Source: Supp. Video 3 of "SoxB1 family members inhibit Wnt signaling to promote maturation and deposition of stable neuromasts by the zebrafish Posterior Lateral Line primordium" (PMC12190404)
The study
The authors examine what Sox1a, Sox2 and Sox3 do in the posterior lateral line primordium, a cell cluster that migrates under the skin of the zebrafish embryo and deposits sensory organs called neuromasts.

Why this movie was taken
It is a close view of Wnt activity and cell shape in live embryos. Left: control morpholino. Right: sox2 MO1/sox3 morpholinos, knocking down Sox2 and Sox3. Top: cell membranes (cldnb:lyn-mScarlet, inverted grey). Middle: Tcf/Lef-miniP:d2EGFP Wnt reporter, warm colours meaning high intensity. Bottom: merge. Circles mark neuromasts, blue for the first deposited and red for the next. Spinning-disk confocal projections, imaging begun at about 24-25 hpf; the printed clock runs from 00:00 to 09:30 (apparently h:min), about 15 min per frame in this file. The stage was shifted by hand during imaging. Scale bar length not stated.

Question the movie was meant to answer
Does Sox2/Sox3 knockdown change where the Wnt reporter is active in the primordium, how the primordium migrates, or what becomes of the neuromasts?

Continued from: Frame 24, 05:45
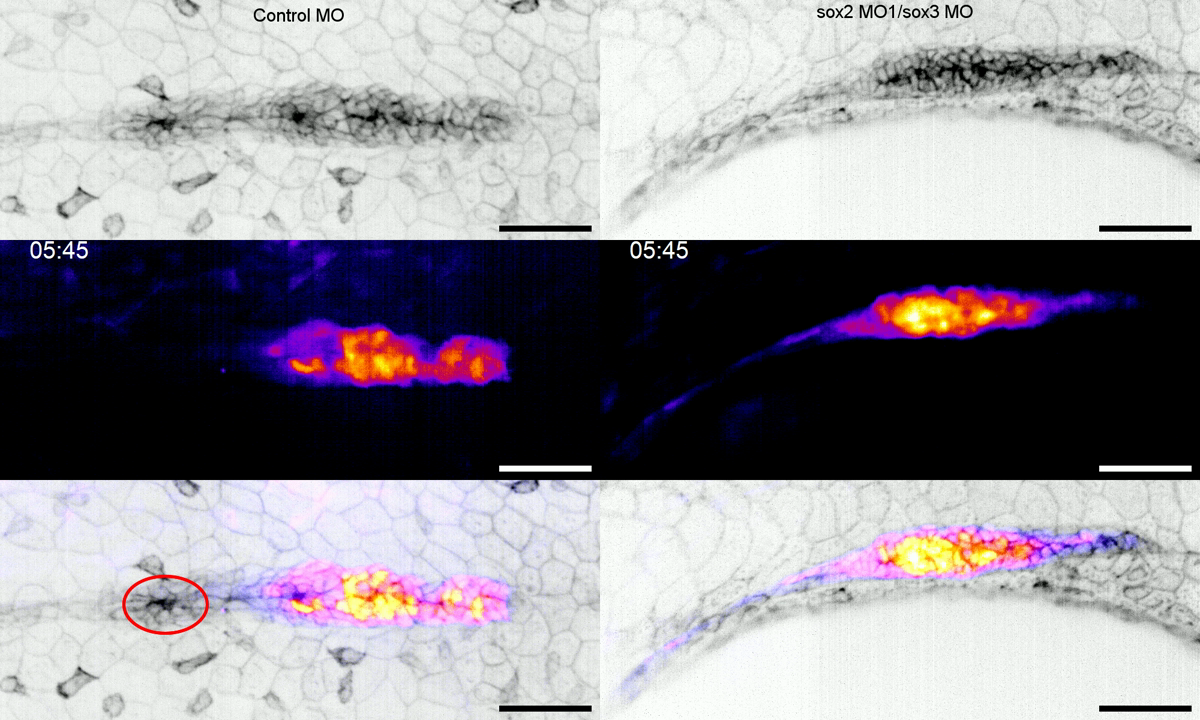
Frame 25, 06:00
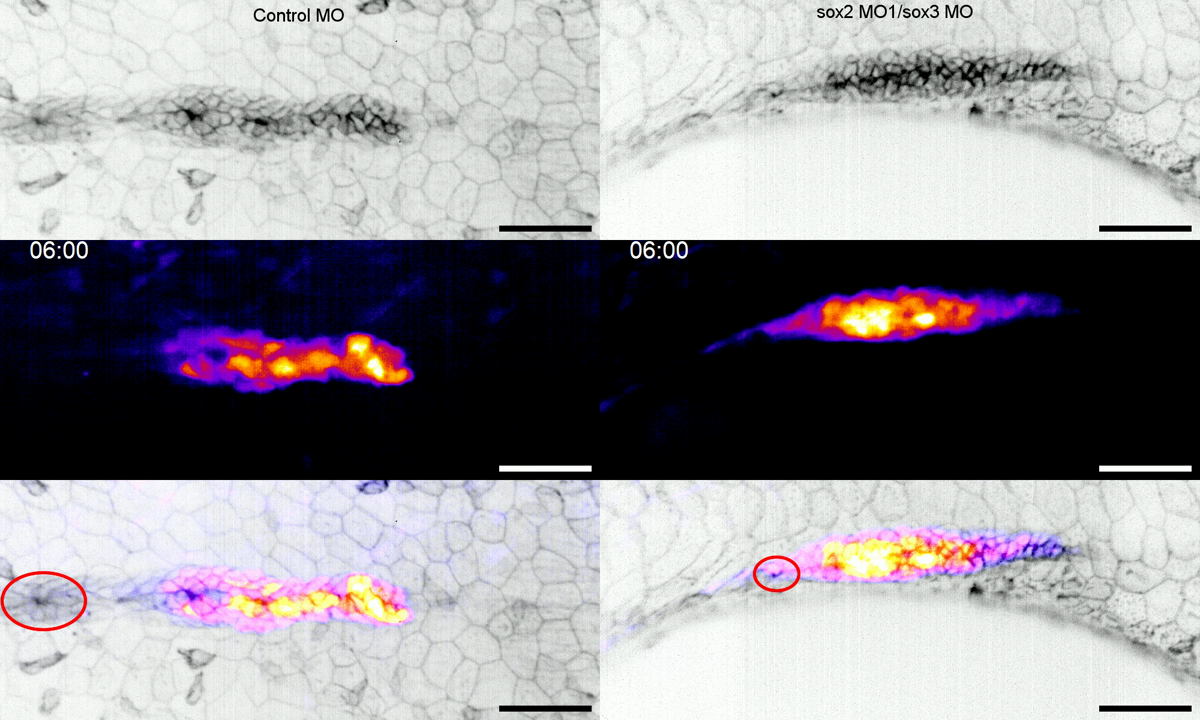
The control primordium is pulling away from its red rosette while Wnt output keeps falling in the next one forward. Against the skin, red creeps about 0.3 of a scale-bar length, the next rosette's focus nearly 0.5 and the tip about 0.6, and the chain behind that focus lengthens slightly, so deposition continues gradually. That next rosette now has a distinct reporter-poor centre and a dimmer bright flank, suggesting that shutdown reaches its constricted core before all its outer cells; d2EGFP decay may lag unevenly. Leading cells become compact and strongly reporter-positive, as expected of a Wnt-maintained progenitor zone, though a focus change as the stage was moved may add to their brightness.

The double-morphant tip makes no clear progress, while the membrane-dense body's rear closes in by about 0.2 of a scale-bar length. Reporter still peaks in its rear half. Red is marked again, now a small cluster just behind the body with weak reporter, about a tenth of the peak, and at most a tiny membrane condensation, so its missing mark did not mean loss. Few cells and poor apical organisation fit impaired neuromast formation, but delay remains possible.

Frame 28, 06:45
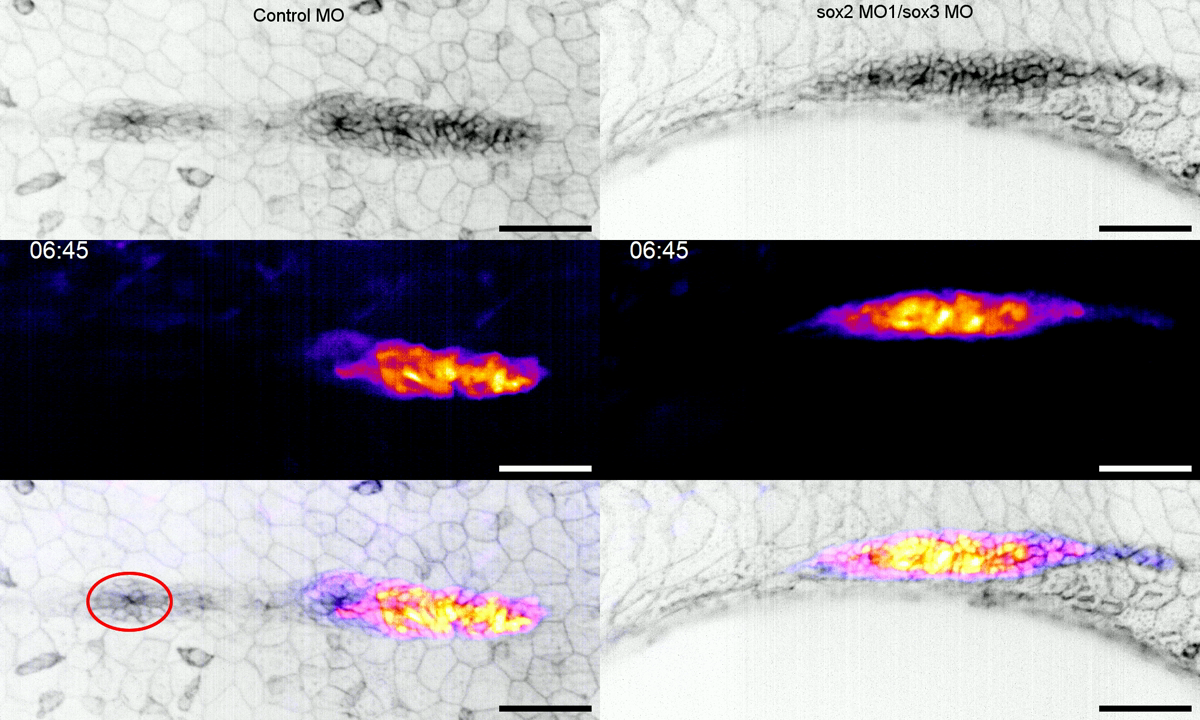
The control primordium has carried the reporter boundary past its next rosette. Against the skin, the tip and that rosette's focus each advance about one and a half scale-bar lengths, so the group keeps its length while Wnt output falls at its rear. The rosette is now mostly reporter-poor, at about a tenth of the peak, with one lingering bright flank; another focus ahead still lies in strong reporter. This repeats the red rosette's sequence: assembly, reporter loss, continued carriage. Red creeps roughly 0.9 and its focus persists, so my "gradual" deposition holds: the chain lengthens although red has not stopped. Cells strung along that chain probably become interneuromast cells.

The double-morphant primordium now moves appreciably: its visible tip gains about one scale-bar length as a thin, low-reporter strand, and its body follows by about half. Some of the tip's gain may be cells coming into focus. Reporter now peaks mid-body and its rear tapers, but membranes still form no clear rosette. The red region is unmarked after 06:15; its cells may have merged with the tapering rear or dimmed, which the membranes cannot resolve.

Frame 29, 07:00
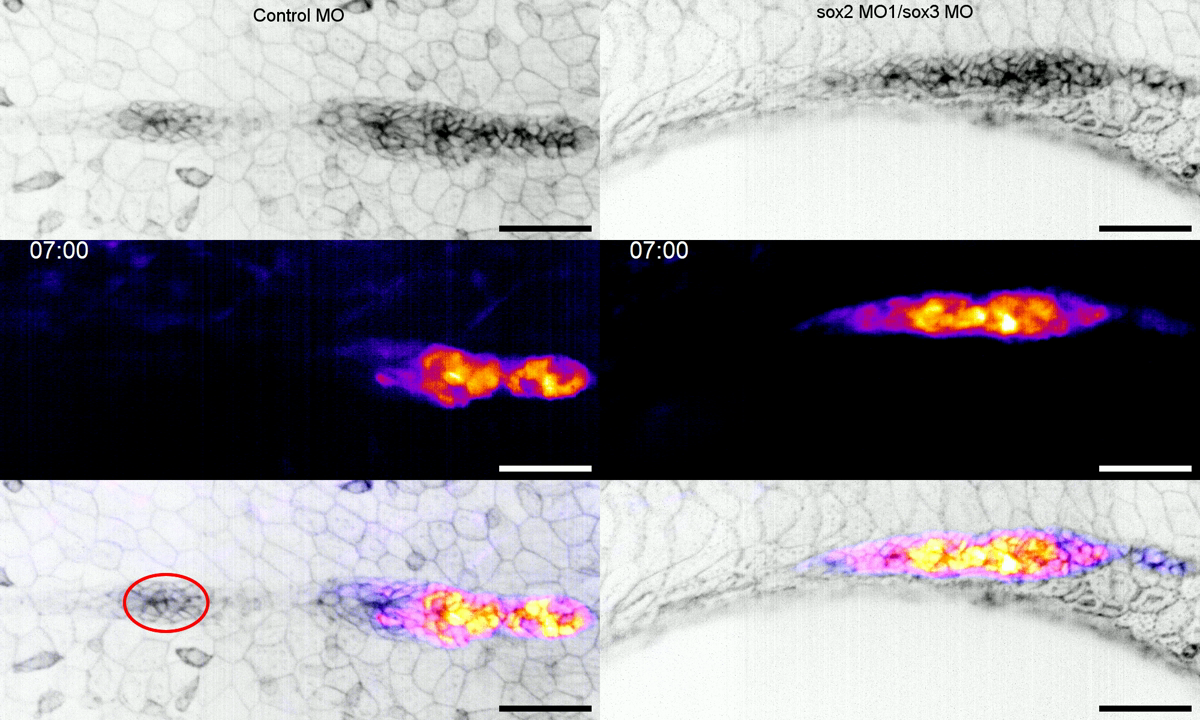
The control primordium keeps migrating while Wnt output falls away behind its front. Against the skin, its tip and both foci behind it gain about half a scale-bar length. The rearmost rosette's lingering bright flank travels with it but dims, so the reporter boundary is advancing through cells in transit, probably as induction stops and d2EGFP decays. The next focus still lies within the brightest reporter. A waist now separates that region from the bright leading domain, yet membranes run continuously across it, so this is probably packing or uneven Wnt output rather than detachment. Red still creeps forward by about 0.3-0.4, only slightly more slowly than the cells ahead.

In the double morphant, the body's front advances about 0.3 of a scale-bar length but its rear barely moves, and strong reporter retreats forward, leaving a longer, dimmer but still positive tail. Wnt decline therefore occurs here without a clear rosette, supporting weakened or delayed restriction rather than its complete absence. The leading strand reaches the field edge, so tip progress cannot be judged.

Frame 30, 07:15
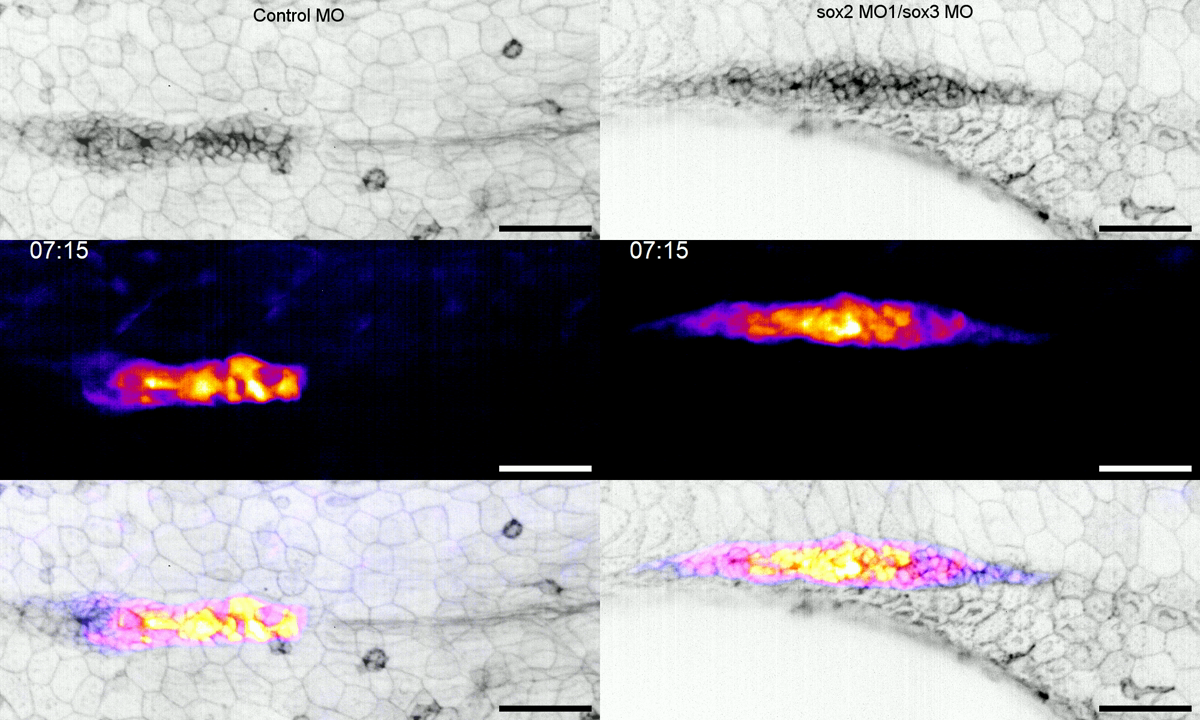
The control primordium keeps migrating as one coupled group. The stage was moved again, but against fixed landmarks its front advances a little over half a scale-bar length and both trailing foci about 0.7, so the group shortens slightly. The waist in reporter fills in as cells close up, supporting my reading of packing or uneven Wnt output rather than detachment. The rearmost focus remains reporter-poor and its flank is dim, while the next focus still lies in strong reporter, so the boundary holds its place among the travelling cells. Red is now out of view. The faint line ahead is probably the horizontal myoseptum, where other work places the Cxcl12a guidance stripe.

The double-morphant body gains about 0.4 of a scale-bar length and its rear about 0.2-0.3. Its true tip is visible again: a thin, low-reporter chain continuous with the body. Reporter now peaks centrally and grades down toward both ends, without a sharp rear boundary. Several small membrane condensations persist without resolving into rosettes, so weakened Wnt restriction and delay both remain possible.

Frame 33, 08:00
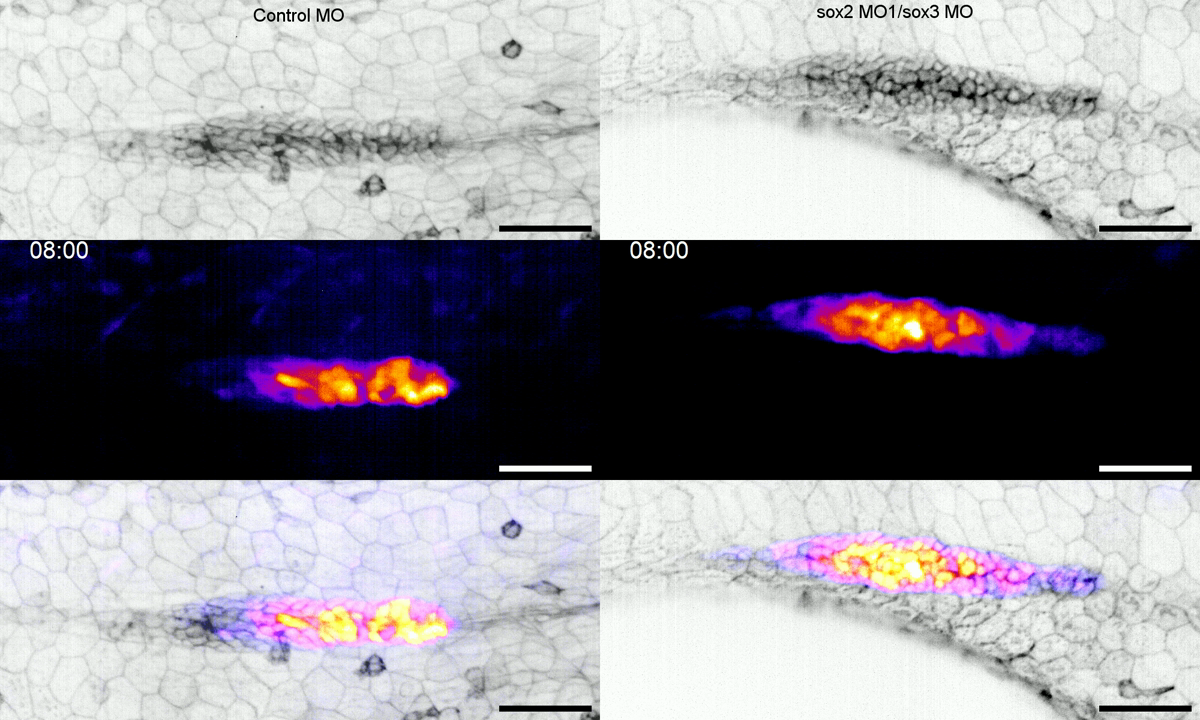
The control primordium keeps a steady pace, about half a scale-bar length every 15 minutes, while Wnt output retreats from its rear. Against the skin, its tip gains about 1.6 scale-bar lengths and the rearmost rosette's focus about 1.3, so the group lengthens and that rosette may be starting to lag before deposition. The strong-reporter edge advances farther than the focus, consistent with continued shutdown and d2EGFP decay, and cells in the middle elongate along the migration axis. I was wrong that the reporter waist had simply filled in: a narrow low-output gap travels with the group, and membranes remain continuous across it. It is probably a few low-Wnt cells rather than a break.

The double-morphant body now moves steadily too, gaining about 0.7 of a scale-bar length, roughly half the control's pace. Its reporter-positive rear closes in slightly more, leaving a dim trailing strand. Reporter still peaks centrally among cobblestone-like cells without clear rosettes, so slow migration is not arrest, but organisation remains impaired or delayed. The tip ends abruptly after 07:45, possibly at an image seam, so its stop is unreliable.

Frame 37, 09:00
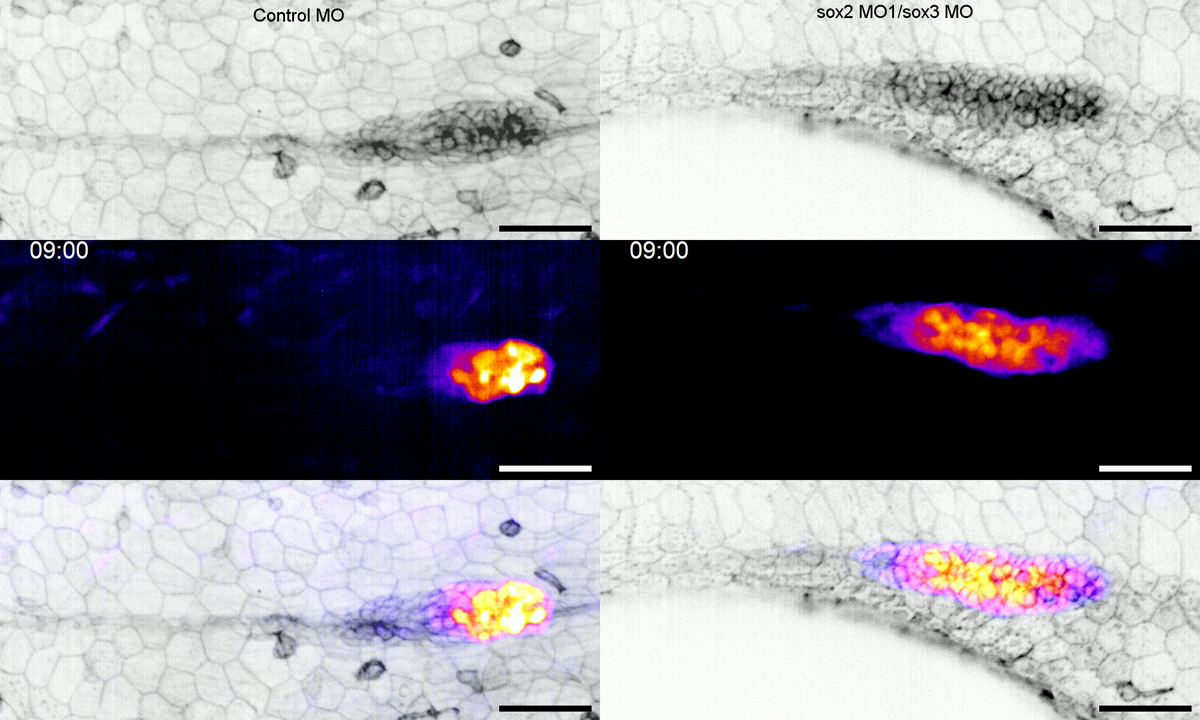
The control primordium is compressing lengthwise because its front slows while the cells behind keep coming. Against the skin, the tip gains about one scale-bar length, nearly all before 08:45, but the two trailing foci gain almost twice that. Crowding widens the front and packs its membranes, and the thicker layer may itself raise the projected reporter there. The stall's cause is unclear: perhaps weaker traction or guidance, or an obstacle. The rearmost rosette keeps its focus with almost no reporter and is still carried, so my suggestion that it was starting to lag was wrong. The low-output gap is no longer distinct.

The double-morphant body likewise shortens, its rear advancing about one scale-bar length. Reporter-positive cells fill the former leading strand, and output spreads more evenly, still without clear rosettes. Its apparent tip hardly moves, but the possible seam makes that uncertain. Red, marked again at 08:30, is a tiny, nearly reporter-negative membrane condensation behind the body. It therefore had not merged, and Wnt output can fall in trailing cells here, although they form only a small cluster.

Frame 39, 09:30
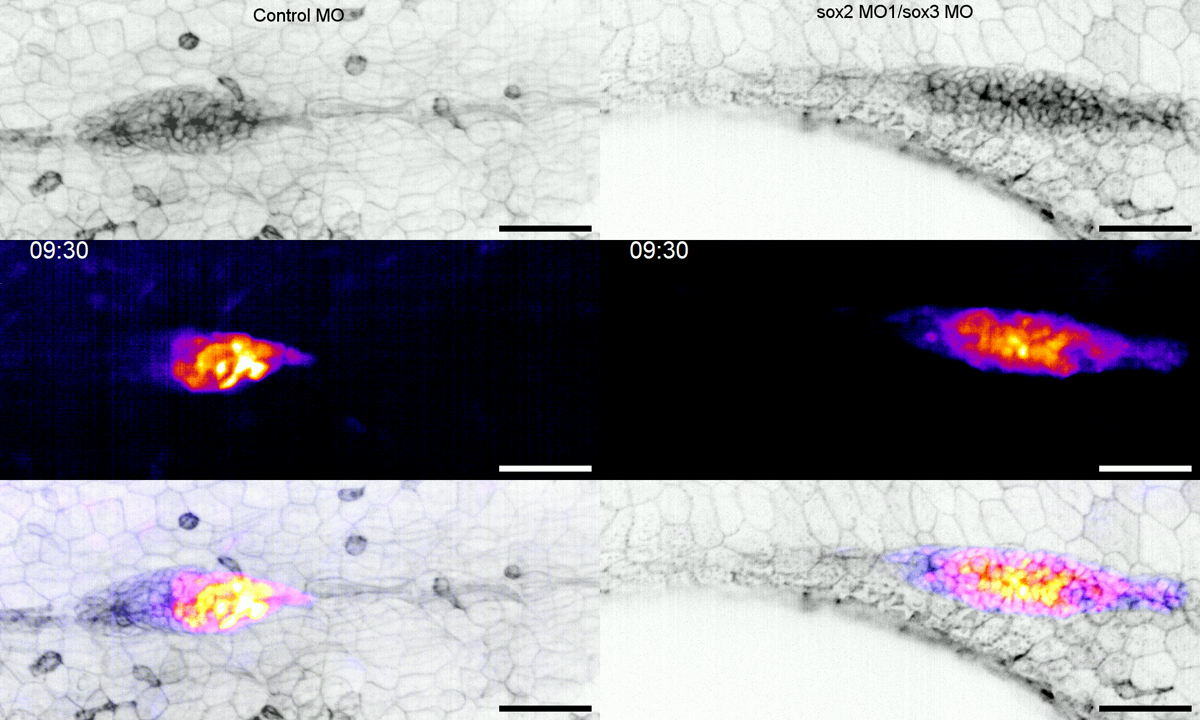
The control primordium is moving forward at its front again, so the earlier stall was temporary. Against the skin, the leading cells extend about 0.9 of a scale-bar length into a slender, reporter-positive taper, while the rear focus gains about 0.75. Stretching has therefore begun only at the tip; the body behind stays broad and compact, probably because just a few leading cells have regained traction so far. The rearmost rosette stays almost reporter-negative and coupled to strongly reporter-positive cells ahead, so it is still not deposited.

The double-morphant front now sends cells about 0.9 of a scale-bar length past its abrupt end as a thin, low-reporter strand, while its rear gains about half. The earlier end was therefore no lasting barrier, although the seam may have hidden cells. Reporter peaks centrally again and tapers both ways, among cobblestone-like cells without clear rosettes. In this pair, knockdown accompanies slower migration, a less sharp Wnt boundary and poor neuromast formation. Delay remains possible, and a causal role for Sox2/Sox3 needs replicates and rescue.

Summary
The lateral line primordium couples collective crawling to front-to-rear patterning: its cells move tailward together, assemble rosettes, lose Wnt output from the rear and leave neuromasts behind. In the control, the blue rosette was nearly reporter-free by 01:00 and separated along a stretching chain from about 01:45. The red rosette formed within the high-reporter zone, fell to about a tenth of peak reporter by 03:45 and near zero by 05:00, was carried onward, and began to lag after about 05:15. The next rosette was mostly reporter-poor by 06:45 and still attached at 09:30. The front stalled around 08:45–09:00, then extended again.

The double-morphant primordium began thin and strung out, then gathered into a thicker body. It hardly advanced for about four hours, moved more steadily afterwards, and was still above the yolk at 09:30. Reporter peaked in the middle or rear of that body, as at 05:45, and no clear rosettes formed by 09:30. Its rear dimmed by 07:00, and trailing cells left only a tiny cluster that was almost reporter-free by 08:30. d2EGFP decay delays every reporter change.

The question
The movie answers partly. Reporter distribution differs: the control boundary moves forward past each rosette (03:45, 05:45, 07:00), whereas double-morphant output extends through the body into its tail (03:45, 05:45), and the tip stays low. The control's red rosette fell to a tenth of peak by 03:45, the double-morphant's red region only around 06:00. This, with later rear dimming (07:00, 09:30), argues for weak or late restriction, not complete failure. Migration is slower but not arrested: the reporter-positive body moved at roughly a sixth of the control's pace until 04:30 and about half afterwards, some 6 against 18 scale-bar lengths overall. Control neuromasts keep a membrane focus as they lag (03:00, 07:00); the double-morphant's marked regions lack rosettes, and red ends as a tiny condensation.

The companion wide-field movie follows the same embryos past 09:30. There the double-morphant primordium later acquires a reporter-poor rear with clear rosette foci (about 12:15–14:15), so rosette assembly and Wnt shutdown are strongly delayed rather than abolished in this embryo. One embryo per condition, focus changes, general developmental delay and morpholino effects prevent a causal conclusion.

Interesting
1. In the control, low Wnt output is not enough to slow a rosette. Red first fell to a tenth of peak about 1.5 hours before lagging, although it reached its floor only shortly before; the next rosette was at a few percent from 07:15 and still carried at 09:30. Wnt loss may permit deposition while another change, perhaps in chemokine response or adhesion, triggers it. The order is clear, the mechanism unknown. Timed Wnt inhibition, with a faster reporter and rosette tracking, could test this.

2. The double-morphant leading strand repeatedly has little reporter (03:45, 05:45, 09:30), whereas control leading cells often report strongly. Peak Wnt output may therefore be displaced rearward as well as persisting there. I am only moderately confident, since thin tissue reads dim and the control's thin tip at 09:30 is similarly low. Reporter normalised to a ubiquitous nuclear marker, plus lef1 and axin2 transcripts, would test it.

3. A control rosette loses reporter in its core before one flank (05:45–06:45). Constricted central cells may shut Wnt down first, or d2EGFP may simply persist in the flank. Confidence is low to moderate, from one rosette. Single-cell tracking with Sox2/Sox3 and Fgf reporters, plus photobleaching to measure new d2EGFP, could distinguish these.

